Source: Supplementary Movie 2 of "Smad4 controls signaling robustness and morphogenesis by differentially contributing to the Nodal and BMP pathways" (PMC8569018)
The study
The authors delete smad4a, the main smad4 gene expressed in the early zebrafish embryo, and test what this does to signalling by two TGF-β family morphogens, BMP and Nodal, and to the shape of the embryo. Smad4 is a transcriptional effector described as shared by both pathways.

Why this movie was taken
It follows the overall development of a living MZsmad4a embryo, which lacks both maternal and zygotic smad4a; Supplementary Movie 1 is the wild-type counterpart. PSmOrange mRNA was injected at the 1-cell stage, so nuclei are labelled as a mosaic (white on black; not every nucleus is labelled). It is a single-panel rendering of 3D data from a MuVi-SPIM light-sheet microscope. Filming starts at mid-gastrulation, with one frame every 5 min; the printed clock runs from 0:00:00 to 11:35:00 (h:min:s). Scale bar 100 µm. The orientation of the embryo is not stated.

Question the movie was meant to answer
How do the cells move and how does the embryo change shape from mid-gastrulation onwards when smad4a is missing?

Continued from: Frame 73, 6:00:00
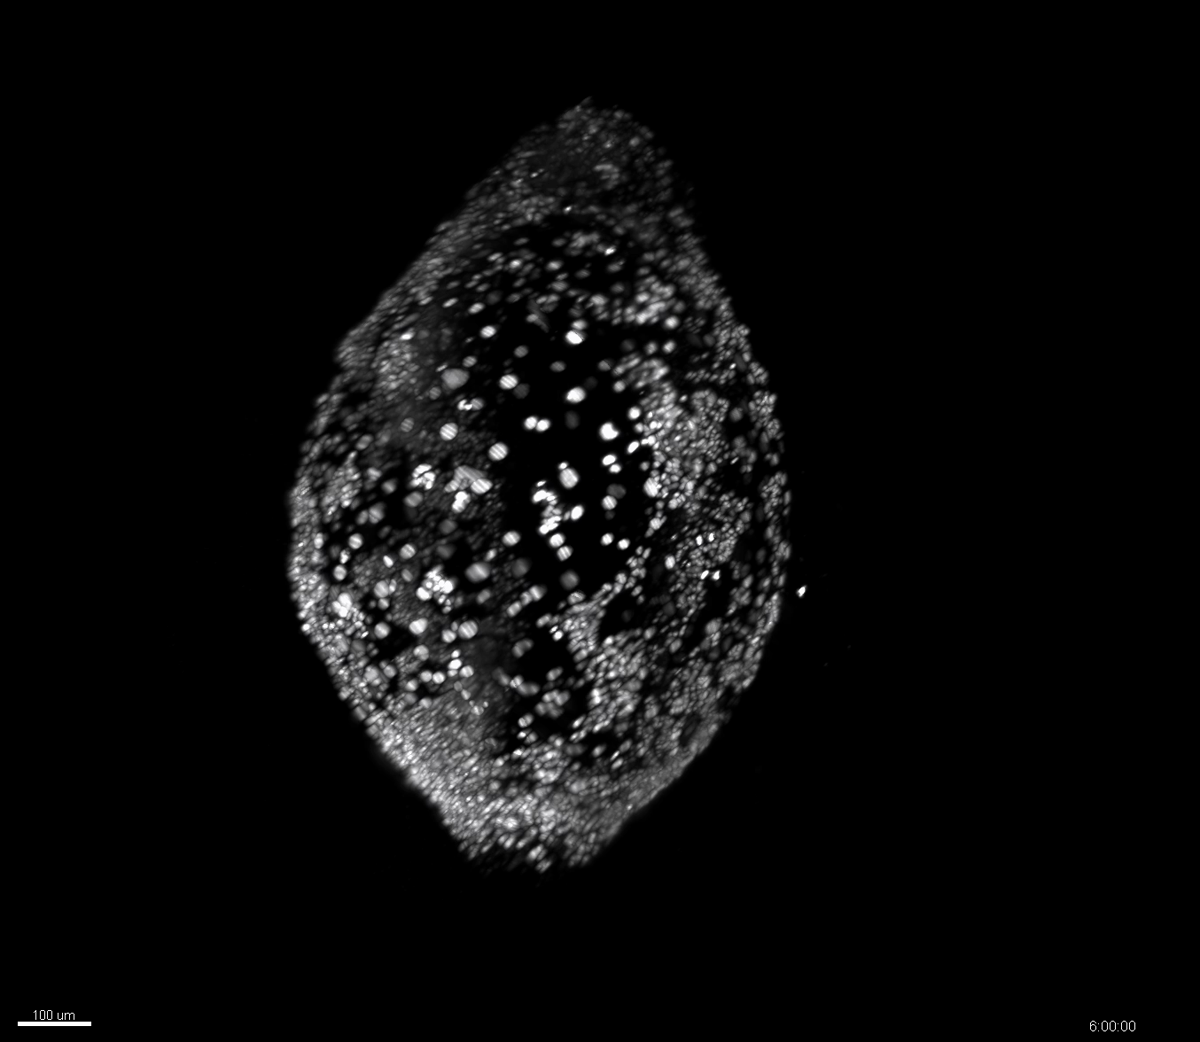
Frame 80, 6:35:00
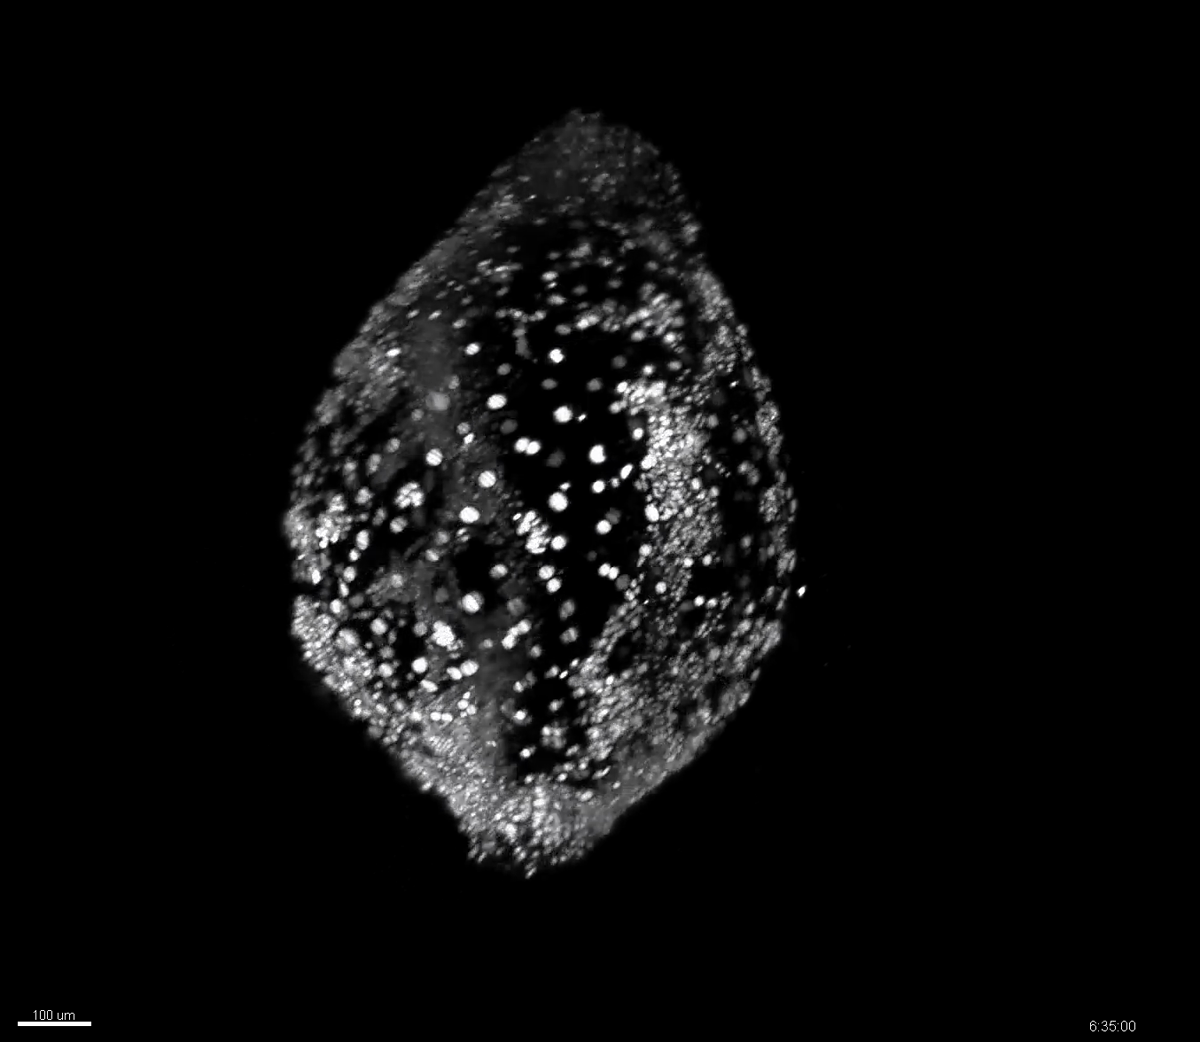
Deep cells keep gathering without smad4a, and on one flank they now form a lengthwise band. Its small nuclei pack closer together, clearest from about 6:20, while a gap opens between the band and the embryo's edge, leaving scattered large nuclei there. The oblique strand swings toward the long axis and links the band with tissue near the blunter end. Cohesion among the cells plus continued convergence would probably produce this; nuclear labels alone cannot identify the tissue as axis, muscle or neural.

The large, probably enveloping-layer nuclei stay separate and drift together about 35–45 µm toward the blunter end, so slow sliding or slight rotation contributes to the motion. The opposite flank loosens into clusters; one bright cluster disperses, through separation or death.

Overall shape barely changes: length stays near 1,050 µm and the middle widens slightly, if at all. The pointed end's shoulder remains concave, so constriction is probably maintained while cells rearrange beneath a persistent cover.

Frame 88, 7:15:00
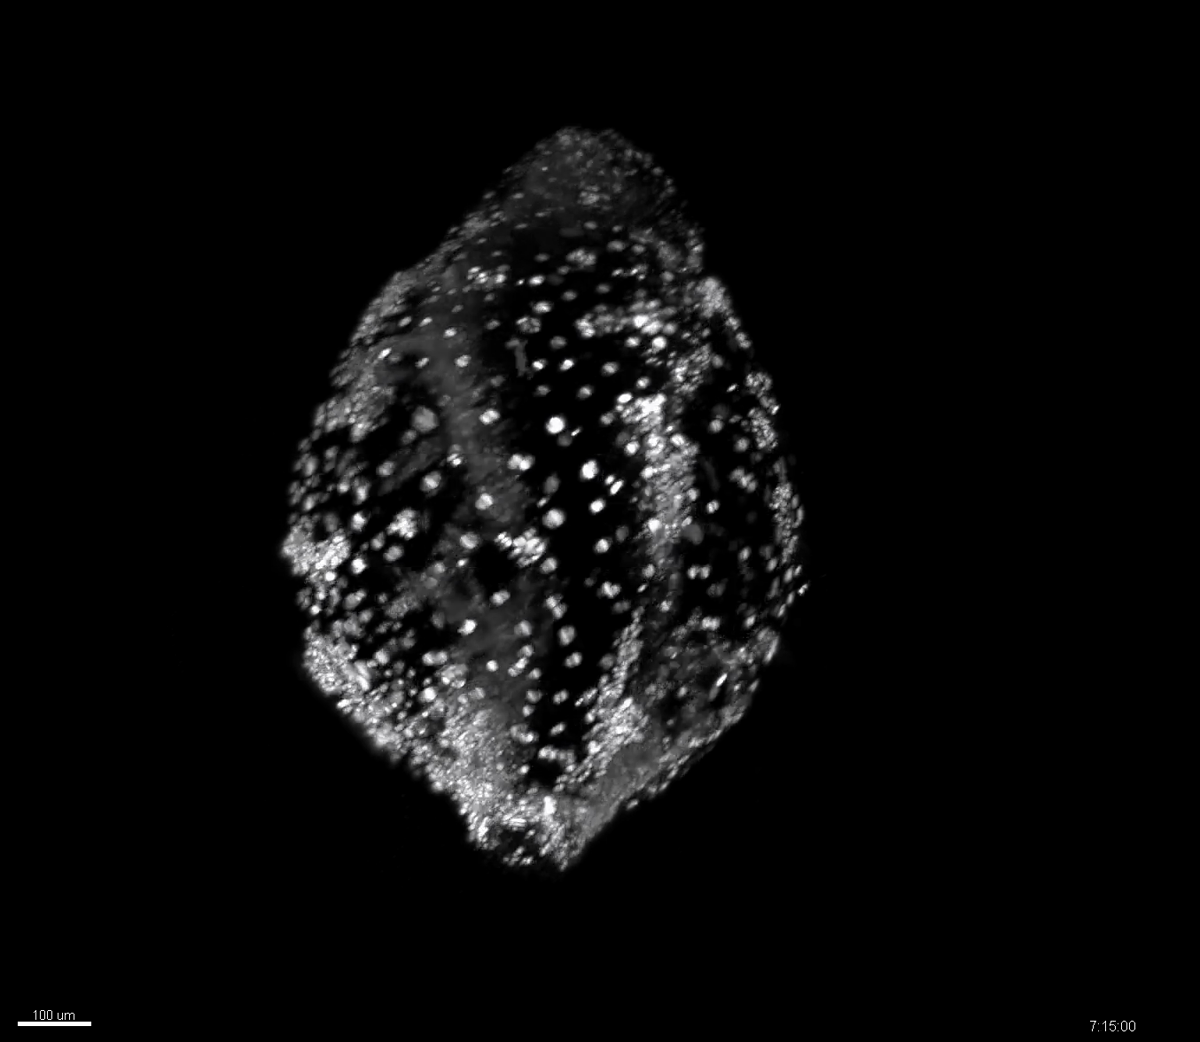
Deep cells without smad4a continue to condense, and the lengthwise band tightens from about 100 to 75 µm wide. Toward the blunter end, the broad oblique tissue thins into a narrow cord that stays joined to the band. Small nuclei beside the cord grow sparser from about 6:50, so cells are probably being drawn into it; the sharper loss at 7:15 coincides with a field-wide dimming and may be exaggerated.

The outline now steps inward on both flanks below the pointed end, where earlier only one side was concave. That favours a constriction running around the embryo, as expected if dorsalised tissue encircles the yolk after BMP loss, over a purely local pinch. Length falls slightly to about 1,020 µm while the middle stays near 700 µm wide, so narrowing of the band does not lengthen the whole embryo.

The large, probably enveloping-layer nuclei keep their spacing and drift only 15–25 µm, so the cover remains continuous. The cord's fate remains unknown.

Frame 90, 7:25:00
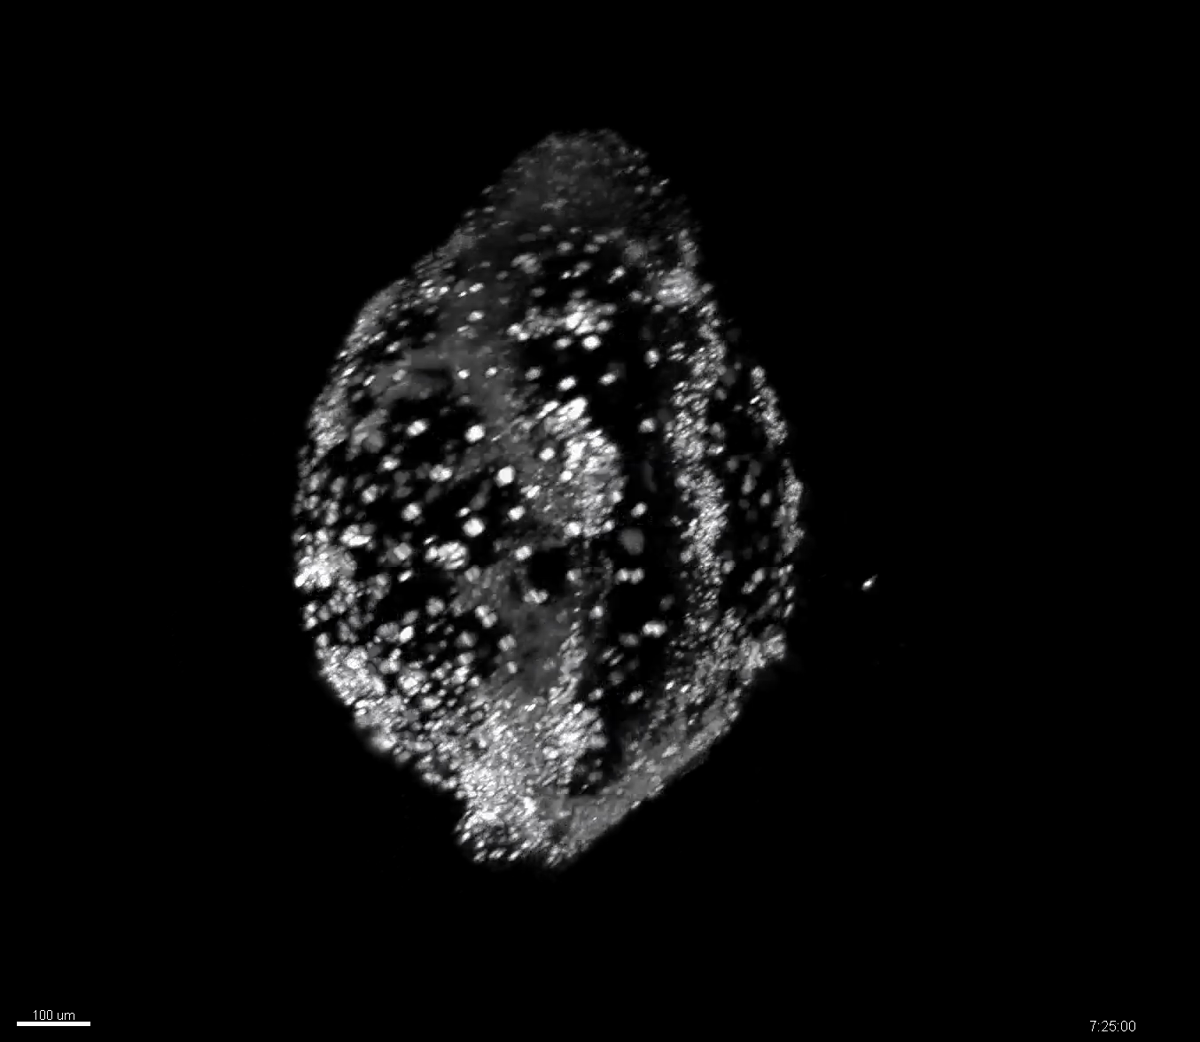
The embryo without smad4a abruptly shifts its tissues around the circumference: the large, probably enveloping-layer nuclei and the brightest deep-cell cluster move sideways together by about 100-110 µm in ten minutes, far faster than before. The enveloping nuclei keep their spacing, so the cover is not tearing here. The diffuse tissue seen through the yolk shifts the opposite way, as far-side tissue would if the embryo rolled about its long axis. A bright body outside the flank, which had stood still there for hours, moves about 90 µm outward in the same ten minutes, the same way as the far-side tissue. The whole specimen therefore probably turns with its surroundings, rather than its layers slipping.

The movement pulls the band apart. A compact cluster separates from a second lengthwise band, leaving about 150 µm between them, and the cord no longer clearly joins the cluster. The earlier tightening and continuity therefore probably reflected, in part, two tissues overlapping in projection. Toward the blunter end, the cord closes on the neighbouring dense tissue; merging and overlap look alike.

Length and width barely change, and both shoulders remain concave, so constriction probably persists.

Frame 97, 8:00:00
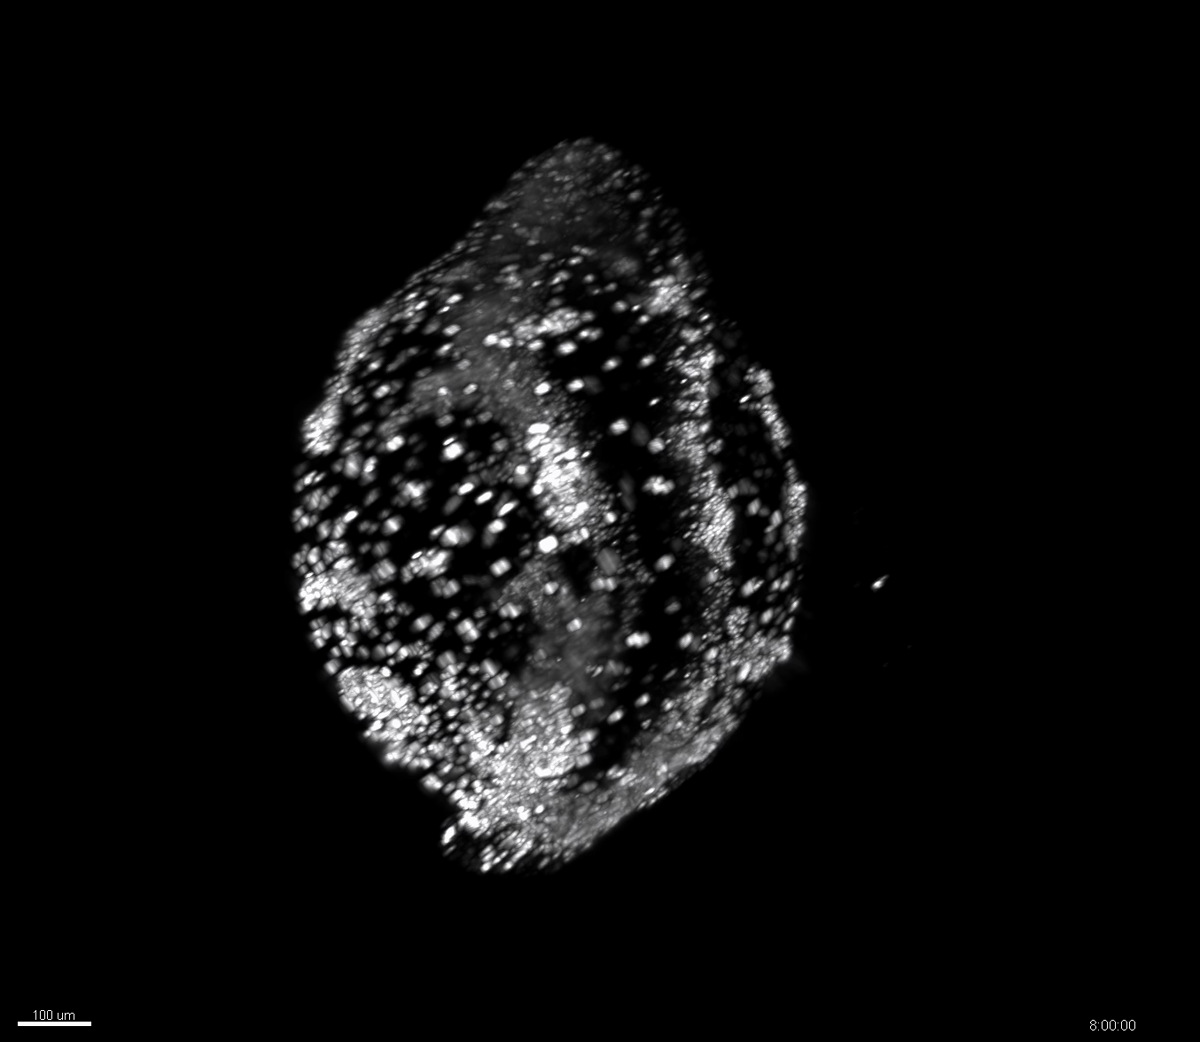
The abrupt circumferential shift subsides after 7:30, and deep cells without smad4a pull together into separate clumps. The thin cord shortens into the dense tissue near the blunter end, mostly by 7:40, and rounds up there. The gap between this tissue and the central cluster widens from roughly 125 to 220 µm, which favours separation over one continuous tissue.

The central cluster itself packs into a shorter, slimmer body, and scattered cells near the blunter end gather into a second compact mass on the flank. The other lengthwise band becomes uneven, densest along its middle. Cohesion between deep cells probably drives this, though rolling could also narrow the tissues in this view.

The pause in rolling is short. The large, probably enveloping-layer nuclei hardly move until 7:55, then travel about 16 µm around the circumference in the last five minutes; nuclei appear doubled and dimmer at 8:00 because the embryo moved during imaging, not because they divided. They keep their spacing, so the cover remains intact. Length stays near 1,010 µm and both shoulders persist: clumping now proceeds without further elongation.

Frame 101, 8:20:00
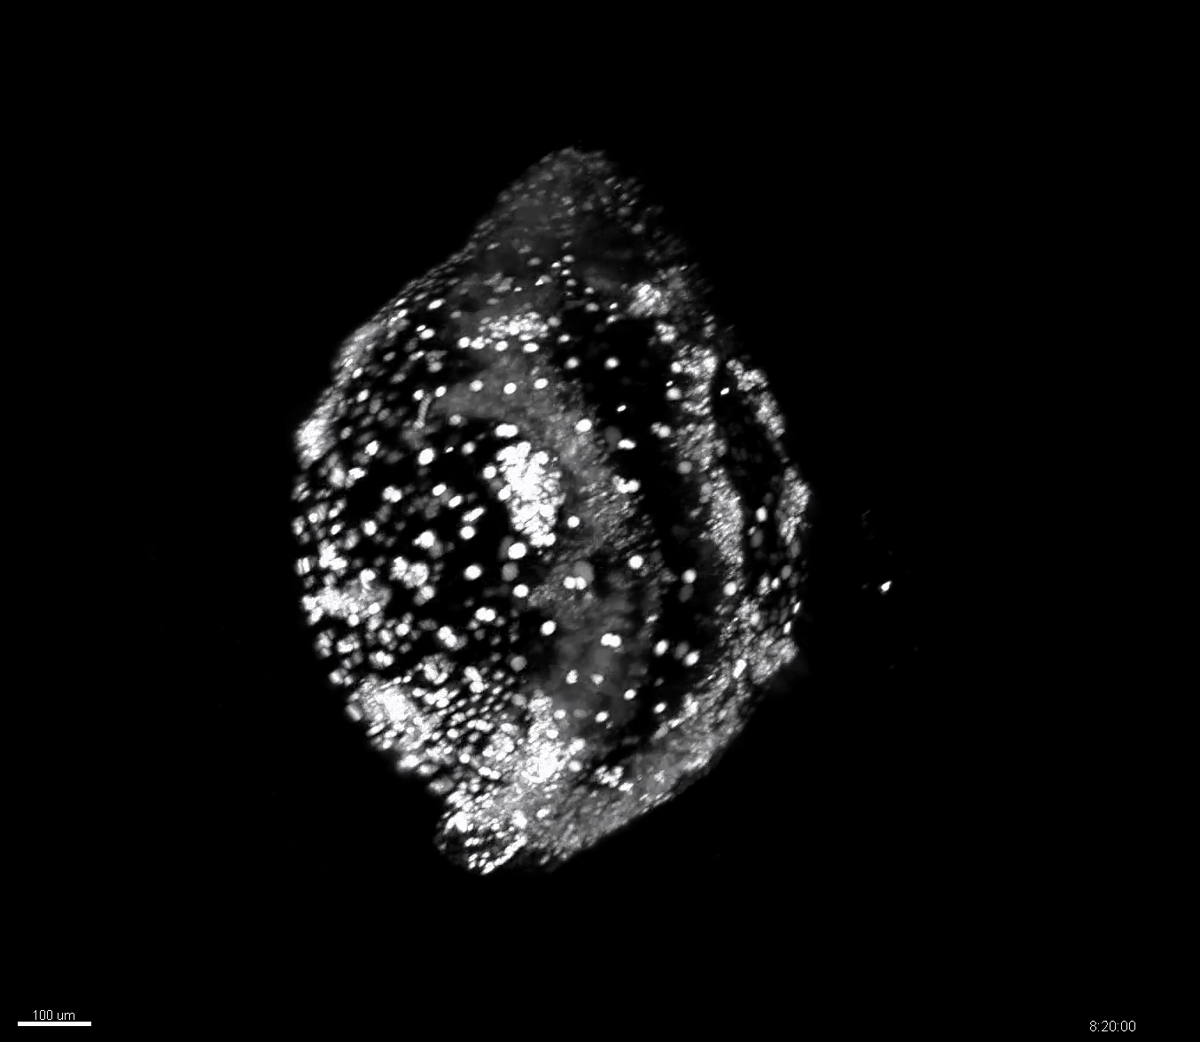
The sideways motion that restarted just before 8:00 carries on in this smad4a-less embryo and then fades. The bright deep-cell cluster and the overlying large nuclei, probably enveloping layer, move together about 35-50 µm around the circumference, more than half of it by 8:05, and then slow to a creep. Because they travel at a similar pace, the cluster probably lies just beneath that cover.

A diffuse band of fine nuclei emerges from behind the cluster and shifts slightly the other way, as far-side tissue would if the embryo rolled. It runs lengthwise through most of the embryo, from below the pointed end to the blunter end, so it is a candidate for the body axis lying on the far side; its nuclei alone do not show its fate. The other lengthwise band barely moves while large nuclei pass it, so it may lie deeper, near the edge of the far side, or slip relative to the cover.

The cluster stays compact without shortening clearly, so its earlier slimming was probably partly a matter of viewing angle. Length stays near 1,000 µm. Most nuclear doubling disappears without any visible division, as expected if movement caused it.

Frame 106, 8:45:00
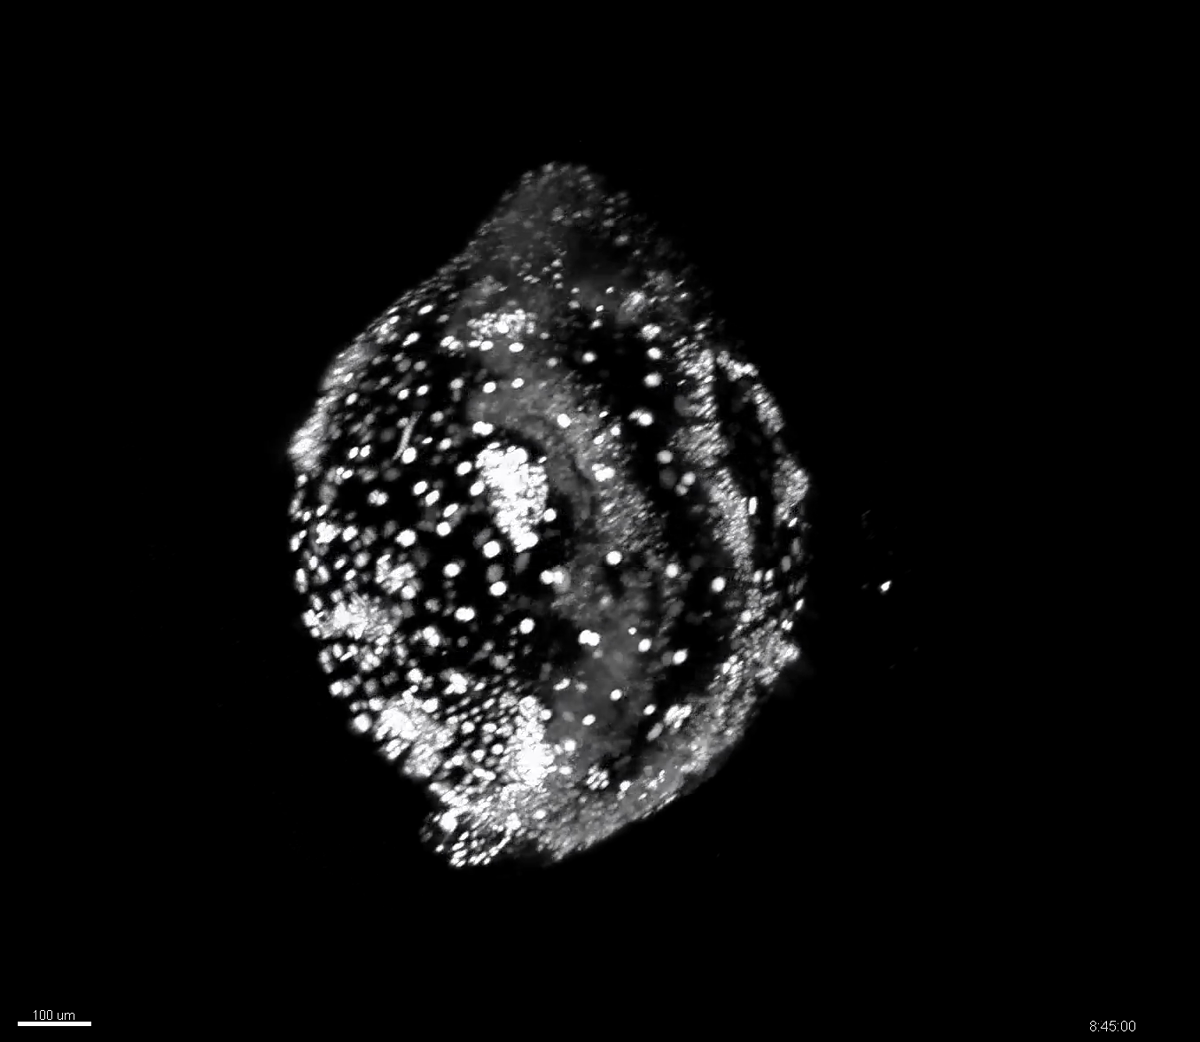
The creep around the circumference continues at a slower pace. Large nuclei, probably in the enveloping layer, move another 25–30 µm together with the bright deep-cell cluster. They still keep their spacing, supporting the idea that the cluster lies just beneath an intact cover. The diffuse fine-nuclei band shifts slightly the other way, so slow rolling remains the simplest explanation.

Meanwhile the pointed knob pulls back about 20 µm, mostly after 8:30, and total length falls to roughly 950 µm while the middle stays near 700 µm. Constriction is therefore no longer lengthening the embryo; tissue tension may be drawing the tip in, or the tip may be tilting away from view.

Deep cells continue to compact locally: the mass near the blunter end becomes denser and narrower, and small groups on that flank tighten, while the central cluster keeps its size. A curved cleft sharpens in the diffuse tissue beside that cluster, possibly a tissue boundary. Without fate markers, neither axial nor Nodal-dependent tissue can be assigned.

